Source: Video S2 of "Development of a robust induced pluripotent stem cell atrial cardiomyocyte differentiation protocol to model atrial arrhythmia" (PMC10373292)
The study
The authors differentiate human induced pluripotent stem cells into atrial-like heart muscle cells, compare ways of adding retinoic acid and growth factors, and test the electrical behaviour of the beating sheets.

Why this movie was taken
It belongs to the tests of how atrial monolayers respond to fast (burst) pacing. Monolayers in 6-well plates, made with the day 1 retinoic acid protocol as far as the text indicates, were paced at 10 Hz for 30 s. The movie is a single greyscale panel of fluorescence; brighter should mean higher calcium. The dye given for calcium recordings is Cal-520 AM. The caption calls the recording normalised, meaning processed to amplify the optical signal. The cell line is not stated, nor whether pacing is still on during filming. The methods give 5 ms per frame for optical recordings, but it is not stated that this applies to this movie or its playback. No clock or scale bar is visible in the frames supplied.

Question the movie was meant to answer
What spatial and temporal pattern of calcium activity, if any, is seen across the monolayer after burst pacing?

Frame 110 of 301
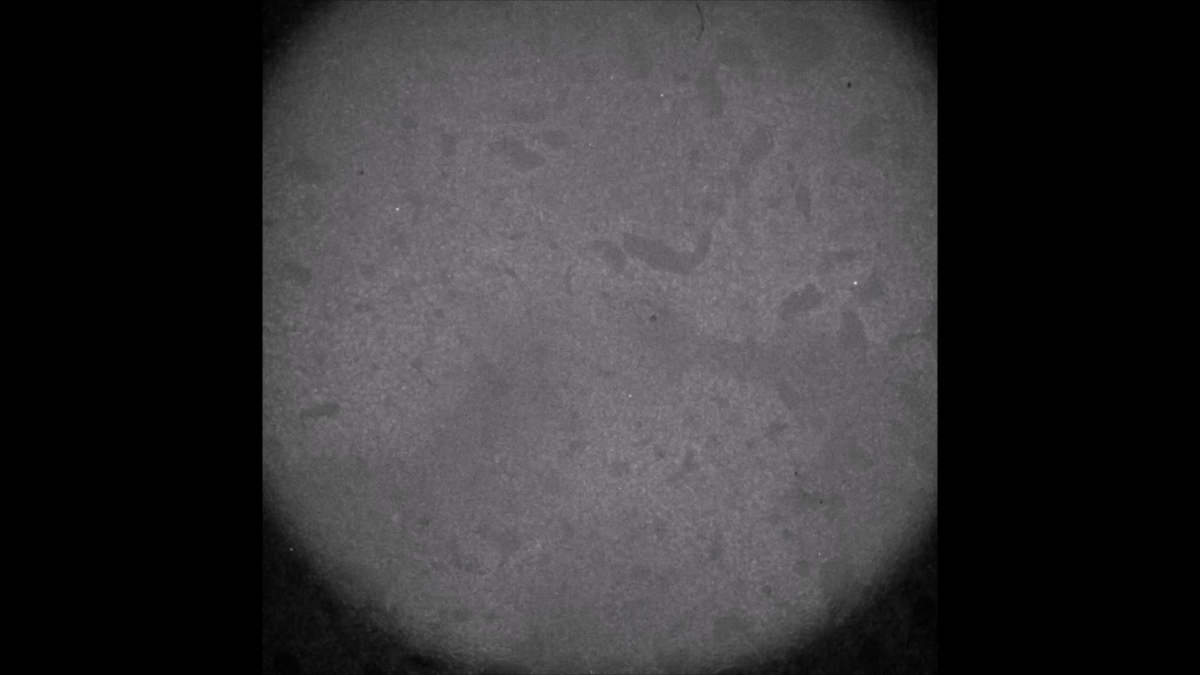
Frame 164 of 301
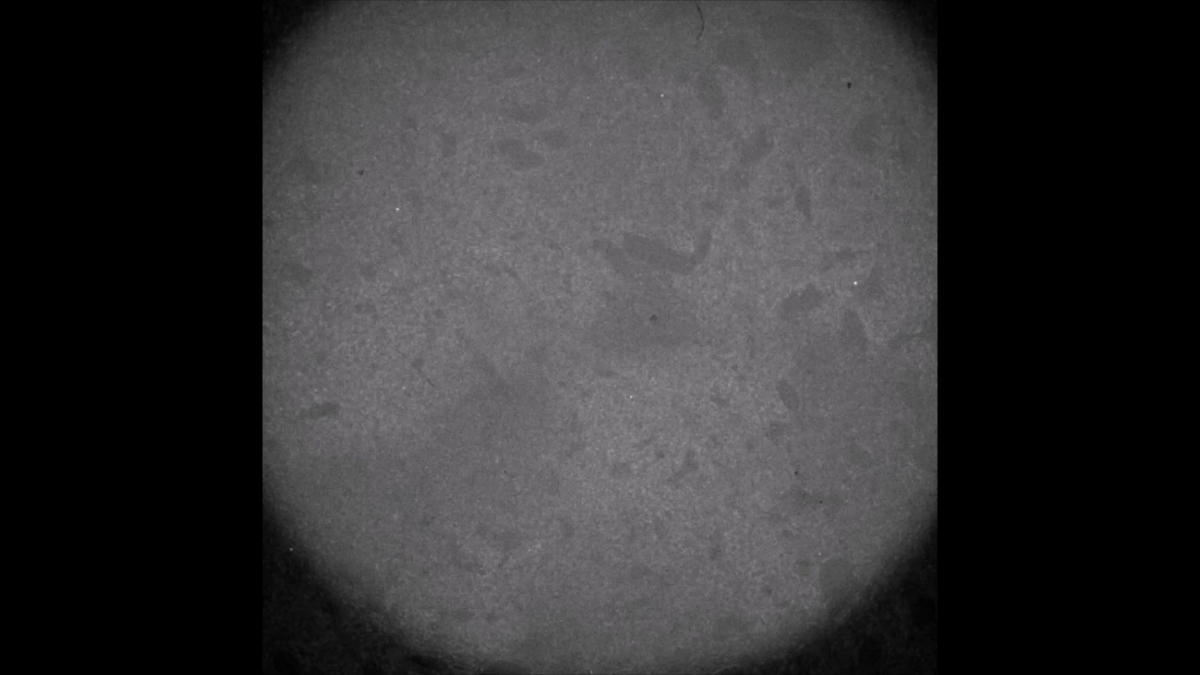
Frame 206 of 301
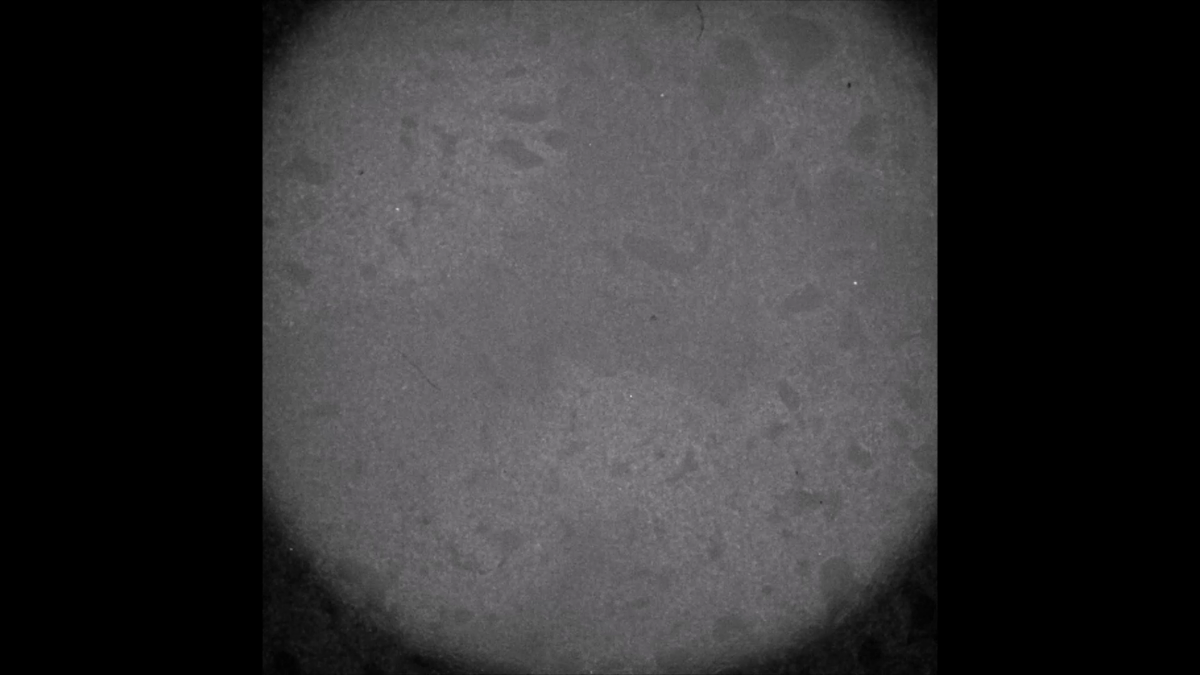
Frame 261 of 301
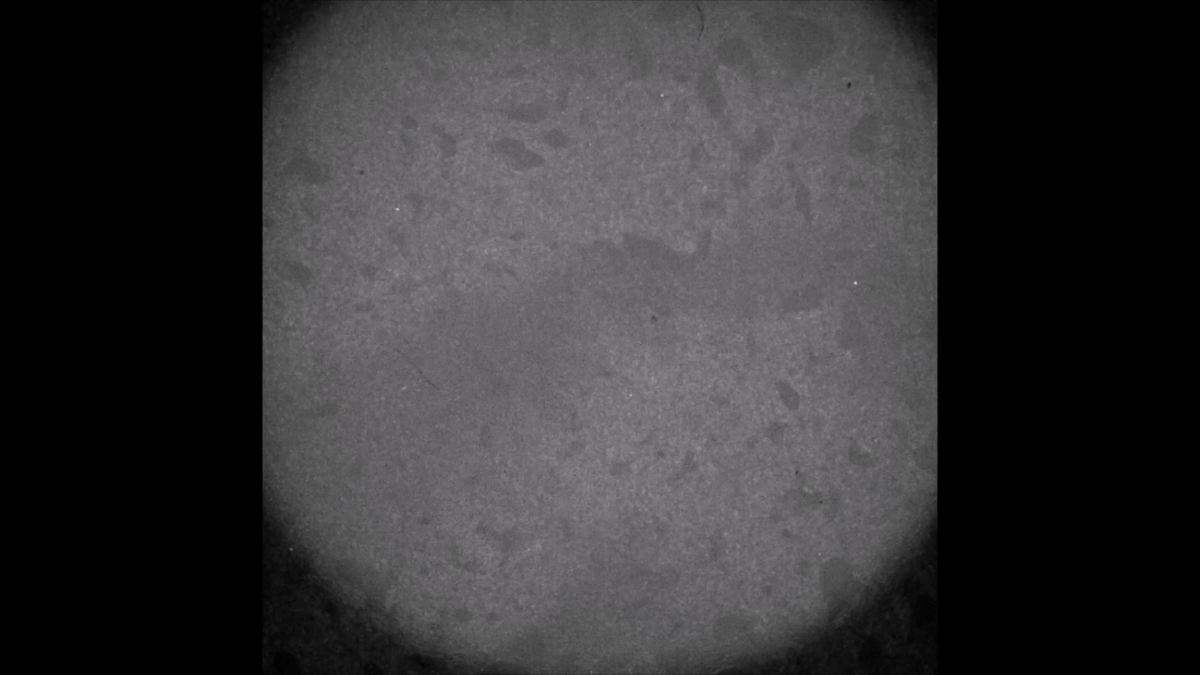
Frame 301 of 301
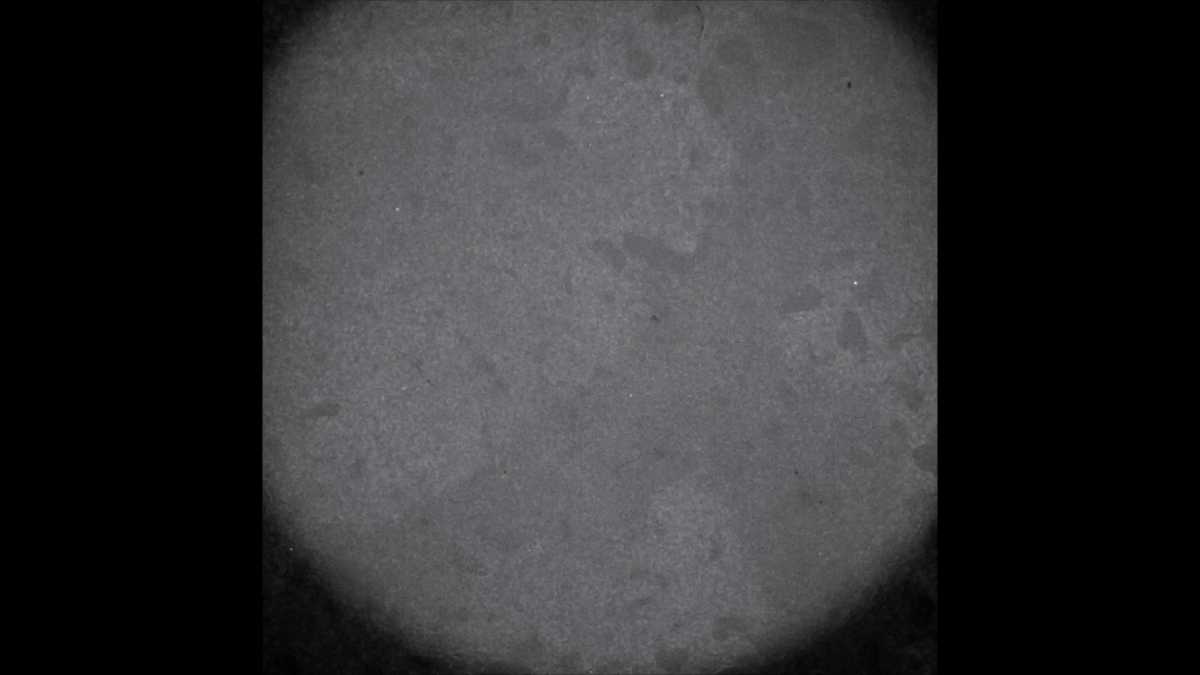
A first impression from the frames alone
Dropped beats in the lower sheet come in groups that fit 6:5 and then 5:4 conduction of the fast rhythm. The notes average the failures as about one in six, but late in the kymograph they look grouped. Long gaps of about 13 to 14 frames end near frames 190, 243 and 288. Read by eye, about five activations occupy the roughly 53 frames of the first group and about four occupy the roughly 45 frames of the second, close to six and five left-hand cycles of nine frames. Within each group the intervals appear to go from about 11 frames to about 9-10, with the long pause last. This resembles Wenckebach-type block, in which a driver keeps resetting downstream tissue until one beat fails. If so, the lower sheet is not an independent rotor territory during this period but a follower with intermittent block. The earlier gap near frames 145-157 does not fit an integer group well, so the behaviour may begin only around frame 190.

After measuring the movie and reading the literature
Late dropped beats follow Wenckebach grouping near margin
In one sheet of human lab-grown atrial cells, a patch near the lower margin lagged the fast waves a little more each beat until one wave failed and the lag reset, in both of the two complete cycles whose path could be seen.

After burst pacing, most of this human atrial sheet is excited every nine frames while a central and lower wedge runs more slowly. Is the wedge an independent source, or a follower that drops beats in order?

What speaks against the follower reading comes first. The complete, traceable pattern is two groups in one sheet. Between about frames 53 and 147 the same site slips behind without a clear pause. In the group before 191 the timing fits 5:4, but only 2 of 4 beats trace to the left; one starts at the lower edge of the disc and one is ambiguous. The pause is seen at 80%, 61% and 54% of 56 lower sites. The beat at 245 traces sooner to the right than to the left, and several beats also connect back to the lower sheet's previous beat. Local re-entry reset by outside waves is therefore not excluded.

What supports it is direct. The left cells are clock-like, 9.01 frames, SD 0.04. Near the lower margin the delay behind them climbs 4.8, 6.4, 7.7, 8.3, 8.9; one wave is lost; it restarts at 4.4 and climbs to 6.3, 7.8, 8.7; one is lost; it restarts at 3.8. The groups span 5.99 and 4.91 left cycles. Growing delay with shrinking increments, a lost beat and a reset is the classical Wenckebach sequence (established knowledge). Along the lower edge 5 of 5 and then 4 of 4 left waves cross ever more slowly, and the next stops at x=130 in 2 of 2 groups. Back-tracing reaches the left first in 9 of 10 beats from 191.5 to 289.4. Two constant, independent clocks would not make this sawtooth.

The rows through which the wave enters unbroken narrow towards the margin and then reopen in both groups, and the authors' phase map shows a singularity moving down out of view in the first of them. Seen: the gap narrows as the delay grows. Untested: whether the delay comes from the detour, from poorly recovered cells, or both. Only calcium was imaged, and no clock is given.

The simpler two-rotor recording, Video S1, lacks such pauses. The paper reports many migrating singularities but no rate domains or dropped-beat sequences. Failure of tissue to follow a fast atrial source is well known (PMC3465829). What is added is a beat-by-beat view of it in one human iPSC atrial sheet.

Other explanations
A. Two independent sources with smooth slip: about 5% after frame 190. Against: sawtooth delay, fronts that connect, fit residual 1.04 versus 0.29 frames. For: this does describe frames 53-147. Integer group lengths are weak evidence (chance about 3%; nearly automatic after capture).
B. Local lower re-entry, phase-reset about once per slip by a left or right wave: about 19%. For: self-connected back-traces, a nearby singularity, and right-side entry at 245. Against: 9 of 10 beats also trace directly to a left wave, with the delay growing, and the left keeps SD 0.04 frames so it is not driven by the irregular lower beats.
C. Drifting wave tip: PS:206 moves down at y 410, 470, 490 in frames 189, 207, 217. Not exclusive of the best explanation; it may be its geometry.
D. Artefact: about 1%. Left timing is steady and frames are not looped. The phase movie has a global seam near frames 237-241, so raw fluorescence was used.

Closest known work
Nearest in principle, PMC3465829 (opened): tissue that cannot follow a fast atrial source 1:1 shows wave breakdown, block patterns and separate frequency domains. Same principle; differs in being whole atria, with no beat-by-beat grouping in the passages read. What is left as new: the resolved beat-by-beat delay, failure and reset, with a narrowing entry gap, in a human iPSC atrial sheet.
PMC13710728 (opened): iPSC ventricular engineered tissue, activation delay rising over beats before block and rotor formation; acquired long-QT condition, no periodic grouping in the passages read.
PMC5509676 (opened): stem-cell atrial sheets with stable rotors (CL 312 ms); no Wenckebach match.
PMC4850202 (opened): review of rotors and fibrillatory conduction; no Wenckebach match.
PMC10240081, PMC6215772, PMC5644204 (opened): no match.
PMC11604727 (abstract only): history of Luciani-Wenckebach group beating.
From memory only, not found: rat monolayers with regional potassium-channel gradients and Wenckebach-like conduction near rotors.

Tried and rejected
Integer group length as the decisive test: too weak alone. Back-tracing as proof against local re-entry: not decisive, it also connects some beats to the previous lower beat and gives a few spurious near-zero left times. Extending the traced-path claim to 147-191: dropped, 2 of 4 beats only. Left tissue as sole driver: dropped because of beat 245. Phase movie for timing: seam near 237-241. Looped frames: rejected. A check failed on a missing module. Cycle length in ms not computed, no clock given.

